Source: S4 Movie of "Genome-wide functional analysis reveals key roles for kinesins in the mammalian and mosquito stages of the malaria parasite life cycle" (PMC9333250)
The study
The authors tag and delete the genes for kinesins, microtubule-based motor proteins, in the rodent malaria parasite Plasmodium berghei, and examine where each protein is and what the parasites need it for across the life cycle in mouse and mosquito.

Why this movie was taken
It is part of the closer study of one motor, kinesin-20. It shows a salivary gland sporozoite, the stage passed to the mammal by mosquito bite, from a line with the kinesin-20 gene deleted (Δkinesin-20). Sporozoites were isolated from infected mosquitoes 21 days after infection, mixed with Matrigel and sealed under a cover slip. A companion movie shows the parental control line (WTGFP). The image is a single panel of differential interference contrast (transmitted light, 63× objective), with no fluorescent marker shown. The methods give one frame every 2 s for 100 cycles; this file has 90 frames, and no clock or scale bar is visible in the first and last frames.

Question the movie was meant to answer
Does a sporozoite lacking kinesin-20 move in Matrigel, and if so, how?

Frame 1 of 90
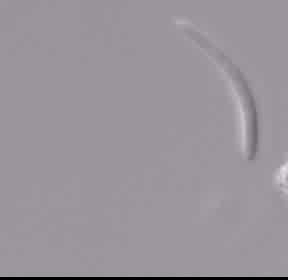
The cell is a single Plasmodium sporozoite without kinesin-20, embedded in Matrigel, a protein gel that stands in loosely for the tissue it must cross after a mosquito bite. From other work, sporozoites glide without cilia or lasting shape change. Myosin A, anchored in the inner membrane complex beneath the plasma membrane, drives short actin filaments rearward; these are coupled to adhesins such as TRAP, so the cell slides forward over whatever the adhesins grip. Subpellicular microtubules running back from the apical end help set the cell's length, stiffness and curve (PMC6669926), and that curve makes gliding paths circular on flat surfaces and often helical in gels (PMC8033522).

Kinesins walk on microtubules and are not the gliding motor, so losing kinesin-20 would more likely act indirectly, through cell shape, polarity or delivery of secreted proteins. The movie asks whether such a parasite still glides, and by what path.

At the start, this mutant has a slender, smoothly curved crescent body, so its overall form has been built without kinesin-20. One end fades and thins, perhaps because it tapers, tilts out of focus, or lies along the slant at which DIC gives little contrast. One frame cannot show whether the cell is gliding, or which end leads.

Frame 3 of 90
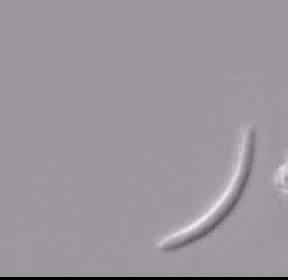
The sporozoite is gliding actively, so losing kinesin-20 has not abolished the actin-myosin drive in this cell. It slides along its own curve, its rear passing through the stretch of gel where its body lay at the start, while nearby material stays put; drift would carry both, and would not make the cell follow its own outline. The end that was sharper at first leads and is presumably apical, with adhesins carried backward along the body.

The cell advances about half its length in the first step and under a third in the second; at 2 s per frame and a length near 10 µm, that is about 2.7 then 1.5 µm/s, where sporozoites on glass average 1-2 µm/s (PMC12884444). Uneven adhesion turnover could explain the slowing, but so could a longer gap between the first two frames, since no clock is shown.

The body bends inward around an arc and gains contrast as it turns off its first slant. DIC weakens edges along one direction, so the earlier fading need not mean a tilt, and nothing yet shows movement in depth.

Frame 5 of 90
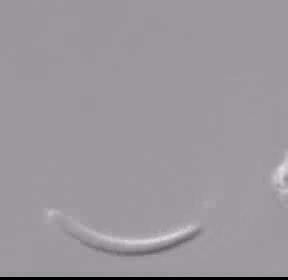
The sporozoite keeps gliding the same way round its arc, now at a steadier pace. Front and rear each advance a little over a third of a body length per frame, roughly 1.8-1.9 µm/s if the cell is about 10 µm long. Because the two ends keep step, the body is neither stretching nor stalling on a stuck rear adhesion. In other work, sporozoites whose TRAP cannot be cleaved by a rhomboid protease move about one length and then stick at the rear (PMC3406075); here adhesins are presumably released as fast as new ones engage.

The cell's axis has turned by about a sixth of a circle in 4 s, with the rear following where the body had lain. The rigid curve, probably held by subpellicular microtubules and pellicle, seems to set the path, so this mutant can still steer consistently.

The leading end fades while the middle stays sharp, just as it swings onto a slant parallel to the one on which the rear was faint at the start. DIC contrast is lowest along that direction, so this is more likely an orientation effect than the front leaving the focal plane, and it does not argue for a helical path.

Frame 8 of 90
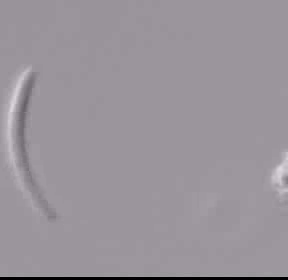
The sporozoite has glided about one full body length in 6 s, and its rear now lies almost where its front was at frame 5. That is about 1.6 µm/s for a cell around 10 µm long. Each step covers close to a third of the body at both ends, with only a small dip midway, so adhesion and rear release remain balanced and the motor shows no lasting stall without kinesin-20.

The long axis has turned about a fifth of a circle in the same direction, while the body keeps similar curvature. A stiff pellicle with its subpellicular microtubules probably guides this turn; at this rate a circuit would take about half a minute.

The front has regained strong contrast, and the faint zone has passed to the rear. The faintness stays with the diagonal stretch of the arc while the cell slides through it, as expected if DIC orientation causes it; a flat circle and a shallow helix both remain possible.

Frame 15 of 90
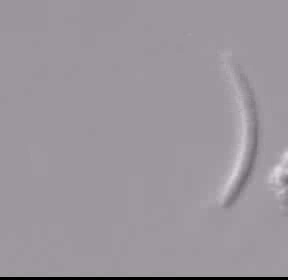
The sporozoite keeps gliding around one regular circle, travelling about two and a half body lengths in 14 s with the same end in front. Front and rear each advance about a third of a body length per 2 s, near 1.7 µm/s for a 10 µm cell. So its actin-myosin drive and the turnover of its adhesions run without a visible pause or skid despite the missing kinesin-20.

The body axis turns through about half a circle, matching the earlier estimate of a circuit in about half a minute. The circle is roughly one and a half body lengths wide, and the cell holds its curve throughout, so its bent pellicle and microtubules probably still set the path.

A faint zone stays on the same slant of the path while the body slides through it, from middle to rear. That favours DIC orientation over tilt, so a nearly flat circle fits better than a steep helix.

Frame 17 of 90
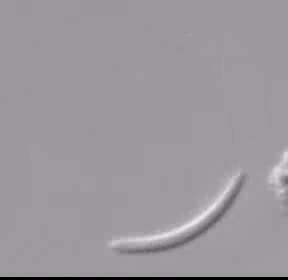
The sporozoite keeps gliding with the same end in front, so its actin-myosin drive is still turning over smoothly without kinesin-20. Front and rear both advance about 0.4 body length in the first 2 s and about 0.35 in the second, or roughly 2 then 1.75 µm/s for a 10 µm cell. With the ends in step, neither a stuck rear nor stretching explains this small slowing.

The body turns by about a sixth of a circle in 4 s without changing its bend. Added to the turns in earlier notes, that makes about one full circuit since frame 3, so the mutant sustains circling, probably guided by its rigid curved pellicle and microtubules.

The front was dull at frame 15, yet 2 s later the body is crisp at that place. At frame 15 the narrow leading tip lay there and the whole cell looked a little duller, probably from image compression, whereas now the thicker middle fills the same stretch. This change therefore says nothing about depth, and a nearly flat circle still fits.

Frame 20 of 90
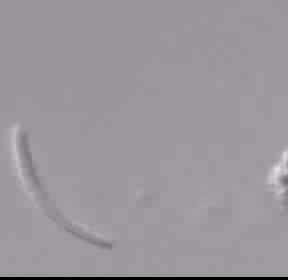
The sporozoite slows briefly and then recovers, while its steering stays the same. It advances about a quarter of a body length in the first 2 s, then nearly 0.4 and 0.35 in the next two steps, or roughly 1.2, 2.0 and 1.8 µm/s for a 10 µm cell. Front and rear slow and speed up together, so the dip is not a stuck tail stretching the cell; it could reflect a temporary change in grip or in adhesion release.

The body turns less during the slow step and more during the fast ones, nearly a quarter circle in 6 s, so the turn per distance travelled is almost constant. That is expected if the cell's fixed curve, probably held by its pellicle and microtubules, sets the path independently of motor output, and neither appears disrupted here without kinesin-20.

At the faint waist, the light and dark edges swap sides, as DIC predicts for that slant. Orientation therefore explains this zone well, though slight depth changes remain possible.

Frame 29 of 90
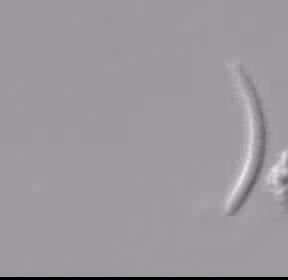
The sporozoite keeps circling without kinesin-20, covering nearly three body lengths in 18 s, about 1.6 µm/s if the cell is 10 µm long. Most steps are near a third of a body length; a few dip to little more than a quarter and recover, with both ends still in step, which suggests passing changes in traction rather than a stuck tail.

The cell turns about 220° in this interval, making about 1.9 circuits since frame 3. Its turn per distance stays nearly constant, strengthening the case that its stiff, curved pellicle and microtubules set the path. It passes close to the stationary clump without swerving or slowing.

The body fades on the same slant at opposite sides of the circle, again with reversed edges, supporting DIC orientation. It stays in focus, so a steep climb through the gel is unlikely, though a shallow helix or tilted circle remains possible.

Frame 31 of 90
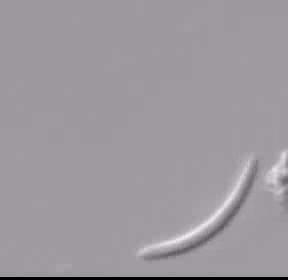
The sporozoite keeps circling at a steady pace, so its myosin drive and the release of its adhesions remain in balance without kinesin-20. Front and rear each advance about 0.3 body length per frame, near 1.5 µm/s for a 10 µm cell, and the end-to-end distance barely changes, so any stretch or snag at the tail is too small to see.

The axis turns by about an eighth of a circle in 4 s with the bend unchanged. Turn per distance matches earlier circuits, as expected if the stiff pellicle and its microtubules set the path.

The body slides past the clump with only a narrow gap, well under half its own width, and the clump does not shift. A gap in one image plane makes contact unlikely on this pass, so it hardly tests how the cell handles an obstacle.

The rear, faint at first, sharpens as it comes round to a new slant, again favouring DIC orientation over a climb in depth, though a shallow tilt is not excluded.

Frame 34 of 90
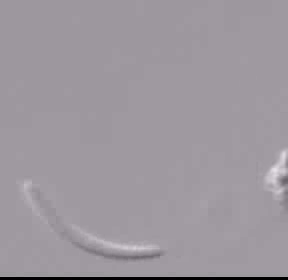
The sporozoite keeps gliding with the same end in front and completes almost two and a quarter circuits since frame 3, so sustained circling does not depend on kinesin-20 in this cell. Its front and rear each advance a little over a quarter of a body length in the first two steps, then about a third in the last, or roughly 1.4, 1.4 and 1.6 µm/s for a 10 µm cell. The first two steps are slower than on the first circuit, but the ends still keep step, so a snagged tail is unlikely; a small change in traction or motor output is a guess.

The axis turns by nearly a fifth of a circle in 6 s, and turn per distance stays almost constant. The slower pace therefore has not altered the steering, as expected if the stiff, curved pellicle sets it.

The front half fades on reaching the familiar slant, with its light and dark edges reversed. This again fits DIC orientation and is not evidence that the cell dives into the gel.

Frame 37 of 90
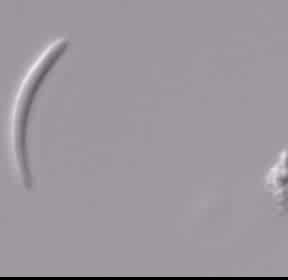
The sporozoite speeds up slightly and then eases off, so the slower pace before frame 34 was a fluctuation in traction or motor output rather than the start of a run-down. It advances about 0.33, 0.36 and 0.30 of its length in successive steps, near 1.6, 1.8 and 1.5 µm/s for a 10 µm cell, with front and rear in step.

The tail now lies almost exactly where the front was 6 s ago, so the cell follows its own track without visible sideways slip. Its axis turns by just over a fifth of a circle, still in proportion to distance, as a fixed pellicle curve would predict.

It has now glided roughly eleven body lengths since frame 3. In other work, adhesins are secreted apically and must be cleaved from the surface for smooth gliding, perhaps along the whole body rather than only at the rear (PMC3406075); if that holds here, this mutant probably still supplies enough of them, which argues against a severe delivery defect without kinesin-20. The front regains contrast after leaving the faint slant, again fitting DIC orientation.

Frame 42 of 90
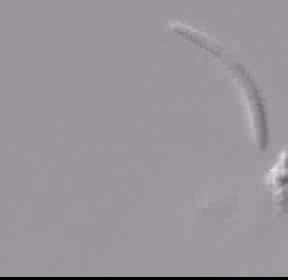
The sporozoite keeps its gliding machinery running at full pace without kinesin-20, covering about 1.6 body lengths in 10 s. Four steps of roughly a third of a body length are followed by one nearer 0.26, or about 1.7 then 1.3 µm/s for a 10 µm cell. Both ends slow together within measuring error, so a snagged tail is not evident. The dip comes as the front nears the stationary clump, but a gap remains and similar dips occurred away from it, so another fluctuation in traction is more likely than collision.

The cell turns just over a third of a circle, reaching about 2.8 circuits since frame 3. Its turn per distance stays nearly constant, again as expected if the stiff, curved pellicle sets the path.

The apparent break in the body stays at one place on the track while the cell slides through it, with edges reversed on either side. It is therefore a DIC orientation effect, not a constriction of the cell.

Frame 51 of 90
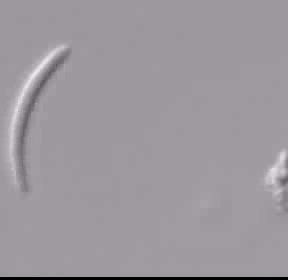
The sporozoite passes three circuits since frame 3 and reaches nearly three and a half, still with the same end leading, so its motor and adhesion turnover keep going for well over a minute without kinesin-20. It covers about three body lengths in 18 s: early steps average near 0.37 of its length, then 0.3-0.34, or roughly 1.8 then 1.6 µm/s for a 10 µm cell. Front and rear stay in step throughout.

Early in this interval its outer flank slides against the stationary clump, closer than at frame 31, and one of its fastest steps falls there. The clump does not move, so any contact, which a single image plane cannot prove, costs no traction; this supports reading the dip at frame 42 as a fluctuation.

The cell turns about 232°, matching the turn per distance of earlier circuits, but the whole circle now lies about a body width away from that of the first laps. The cell therefore does not simply retrace a fixed track. A helix with much pitch should have left focus after three turns, so near-planar circling is likelier, perhaps along the glass-gel boundary.

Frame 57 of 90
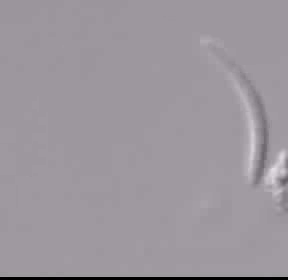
The sporozoite loses pace for one step and recovers at once, so after nearly 3.9 circuits since frame 3 its drive still shows no sign of running down without kinesin-20. It covers nearly two body lengths in 12 s. The first step is about a third of its length, the second less than a quarter, and the rest a third or slightly more, or roughly 1.6, 1.2 and then 1.6-1.7 µm/s for a 10 µm cell. Front and rear slow together, arguing against a tail held by unreleased adhesions.

This dip occurs across the circle from the stationary clump, while the front later draws alongside the clump at full pace. The clump therefore does not explain the dips; patchy grip on the gel or uneven motor engagement is a better guess, though uneven spacing of frames cannot be excluded without a clock.

The axis turns about 145°, less in the slow step and in proportion to distance elsewhere. Curvature still governs steering, whatever the speed, as expected of a stiff pellicle with its microtubules intact enough to hold shape.

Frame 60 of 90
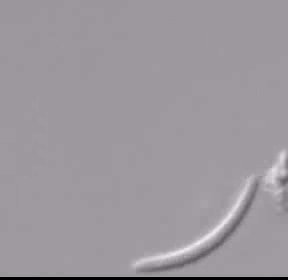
The sporozoite glides almost exactly one body length in 6 s, its tail arriving where its front was at frame 57, so traction and rear release remain balanced without kinesin-20. Successive steps are about 0.35, 0.31 and 0.30 of its length (roughly 1.75, 1.55 and 1.5 µm/s for a 10 µm cell), and the ends keep step. The fastest step comes as the flank draws right up to the clump, again arguing against drag there.

The cell turns about 75°, which is close to the angle its own bent body spans on the circle. Body and path therefore share one radius, the clearest support yet for a fixed pellicle curve setting the path. A groove or shed-adhesin trail from earlier laps could also help hold the cell on course; this movie cannot separate these.

The body is now crisp nearly end to end, including the rear that looked faint, so the whole cell probably lies at nearly one depth, favouring near-planar circling.

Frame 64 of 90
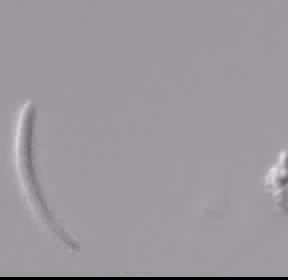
The sporozoite settles into an unusually even pace and completes roughly four and a third circuits since frame 3, so its gliding machinery still shows no fatigue without kinesin-20. Successive steps are about 0.36, 0.33, 0.34 and 0.33 of its length, near 1.7 µm/s for a 10 µm cell, with front and rear in step. Its tail comes away from beside the clump without lagging or shifting it, so nothing there held on to the rear.

The axis turns about 106° in 8 s, in near-equal steps of 25-29°, as expected when steady drive is steered by a fixed body curve.

No groove is visible where the tail has passed, which weakens my frame 60 suggestion that a furrow guides the cell; a shallow one or a shed-adhesin trail could still go unseen.

The front seems briefly severed on the usual slant, yet is whole 2 s later, fitting a DIC contrast null that compression probably exaggerates.

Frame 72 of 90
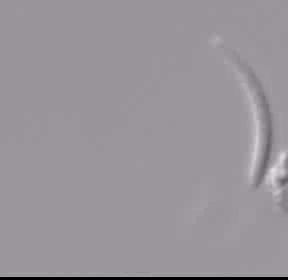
The sporozoite loses the even pace of frame 64 but keeps gliding with the same end in front, completing about 4.85 circuits since frame 3 without kinesin-20. It covers roughly 2.4 body lengths in 16 s, averaging 1.5 µm/s for a 10 µm cell. It slows twice: to under a quarter of its length between frames 66 and 67, and again between frames 69 and 71, where one step of about 0.2 is the smallest so far. Each time it returns to 0.35. Both ends slow and recover together, so changing traction or motor output remains likelier than a stuck tail, and the recovery argues against fatigue.

The first dip comes on the far side of the circle, the second as the front comes round toward the clump. The cell then speeds up as it slides close alongside, and the clump stays put, so obstruction is a poor explanation.

The axis turns about 185°, again near 75° per body length travelled. Steering thus stays independent of speed, as a stiff pellicle and its microtubules would allow. The seemingly detached tail tip was continuous 2 s earlier and lies on the faint slant, so it is not shed material.

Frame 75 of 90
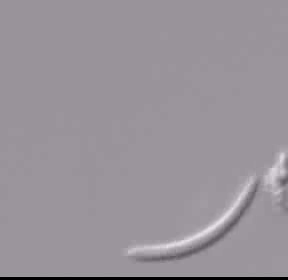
The sporozoite glides about one body length in 6 s and passes five circuits since frame 3, so traction and rear release are still balanced without kinesin-20. Its steps are about 0.32, 0.34 and 0.30 of its length (near 1.6, 1.7 and 1.5 µm/s for a 10 µm cell), with both ends in step. The slow spell before frame 72 was therefore another passing fluctuation in traction or motor output.

The fastest step comes while the outer flank lies against or very near the clump, and the tail then passes beside it without lagging or shifting it. Any contact again costs the cell little grip.

The axis turns about 75°, and the tail arrives almost where the front began, so the body follows its own curve, as a stiff pellicle and its microtubules would dictate. The pale tip from frame 72 moved on with the tail and left nothing behind, confirming that it was not shed material.

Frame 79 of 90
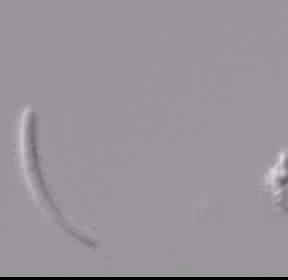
The sporozoite has completed about five and a third circuits since frame 3, so its actin-myosin drive still shows no decline without kinesin-20. Its steps run from about 0.35 of its length down to 0.28, roughly 1.7 to 1.4 µm/s for a 10 µm cell. Both ends keep step as the tail leaves the clump, so nothing there held it. The slowest step comes across the circle, fitting another small fluctuation in traction or motor output.

The axis turns about 95° over 1.2 body lengths, the same turn per distance as before. The cell has never reversed its direction of circling, so it has probably kept the same flank toward its substrate without rolling over. In other work, sporozoites on flat supports circle mainly counterclockwise, and lines with fewer microtubules more often go the other way (PMC6669926). The single WTGFP cell in the companion movie circles in the same sense as this mutant as displayed, so nothing here suggests altered handedness, though one cell of each cannot test that bias.

The front looked severed midway and was whole 2 s later, again a DIC contrast null.

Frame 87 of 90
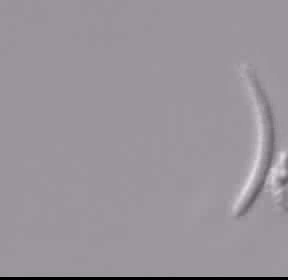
The sporozoite recovers from its slower step and reaches about 5.9 circuits since frame 3, so sustained gliding in this cell does not need kinesin-20. It covers nearly 2.7 body lengths in 16 s, about 1.7 µm/s for a 10 µm cell. Steps range from about 0.3 to nearly 0.4 of its length, with both ends in step, so traction and rear release remain balanced.

The axis turns about 210°, in proportion to distance, again as expected if a stiff pellicle and its microtubules set the path.

The leading tip reaches the clump's edge and passes it in one of the quicker steps. The flank then overlaps that edge while the bulk of the clump stays put, so even close contact would cost little grip.

Near-planar circling brings the cell little lasting advance through the gel. The companion WTGFP cell also circles in one plane for about six laps, so this behaviour is not a sign of the deletion and more likely reflects confinement near the glass; a modest change in speed or path radius cannot be judged from one cell of each.

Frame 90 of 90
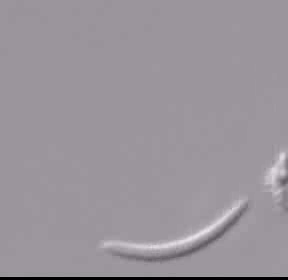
The sporozoite is still gliding at the last frame with the same end in front, at about 6.1 circuits since frame 3 in just under 3 min, so this cell can sustain gliding without kinesin-20. It moves about 0.32, 0.25 and 0.33 of its length per step, near 1.6, 1.3 and 1.7 µm/s if it is 10 µm long. Both ends slow and recover together, pointing to fluctuating traction or motor output rather than a held tail.

The dip comes as the rear slides beside the clump, but dips elsewhere make drag only one possibility. The clump's edge reappears once the tail has gone; the cell either lay over it or pressed a soft edge aside.

The axis turns about 70°, still near 75° per body length, as a stiff pellicle would dictate. Kinesin-20 thus appears dispensable here for drive, polarity and curvature, though one cell cannot reveal how often mutants glide, or any modest difference from WTGFP.

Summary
The sporozoite glides by an actin-myosin drive. In other work, myosin A moves actin filaments coupled to adhesins rearward, while subpellicular microtubules help hold the stiff, curved shape. Here the Δkinesin-20 cell starts as a smooth crescent (0 s), has moved half its length by the next frame (2 s) and is still gliding at 178 s. The same end leads, and it never reverses or stops. It makes about six and a quarter circuits, about 28 s each, and travels roughly 29 body lengths, averaging near 1.6 µm/s if the cell is 10 µm long. Speed dips briefly (around 34 s, 104 s, 132 s and 136-140 s) and recovers, with front and rear in step and body length constant, so release at the rear appears to keep pace with the drive. Turning stays near 75° per body length, as expected if body curvature steers. The fading falls at the same two opposite slants on every lap, so it is DIC orientation; nothing shows movement in depth.

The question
Yes: this sporozoite moves without kinesin-20, by continuous circular gliding in one direction. Frames 1-5 show it already moving, frames 17, 37 and 64 show later circuits, and frame 90 shows it still gliding. The movie answers clearly for this cell: kinesin-20 is not essential for drive, sustained polarity or a curved body. The WTGFP cell in the companion movie does much the same: it circles in the same sense as displayed, about 25 s per lap for some six laps and near 0.3 body length per frame, then nearly halts and leaves the field. Its circle is narrower, about 1.2 body lengths across against 1.5 here, but one cell of each cannot make that a mutant trait. Nor can one cell show what fraction glides. A single focal plane makes near-planar circling likely, but cannot exclude a shallow helix or place the cell relative to the glass.

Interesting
1. Turning stays proportional to distance while speed fluctuates. Body shape may therefore set the path independently of motor output; in other work, sporozoites with shorter microtubules are more curved and circle more tightly (PMC6669926). I am confident of the pattern and less so of the cause. Track many mutant and WTGFP cells, relating body curvature to path radius, then perturb microtubules or pellicle proteins.

2. The circle wanders. Its centre moves by about a body width toward mid-movie, and by the end it lies more than a body width nearer the clump, so the cell goes from passing clear of the clump to brushing it. The clump and a faint spot drift slightly the opposite way early on, so stage drift is not the cause. This argues against a fixed groove or trail holding the course, and could reflect slight slip or gel yielding. The WTGFP circle wanders too, so it is not a mutant trait. Follow the circle's centre with embedded beads and stain shed adhesin.

3. Brief slow steps occur both beside the clump and away from it, without visible stretching. They could reflect patchy adhesion or varying motor engagement; the cause is a guess. Uneven frame spacing would also slow both ends together, and without a clock it cannot be ruled out, least of all for the unusually long first step. Faster, time-stamped imaging with traction-force beads, at different adhesin or actin-drug levels, could separate these.

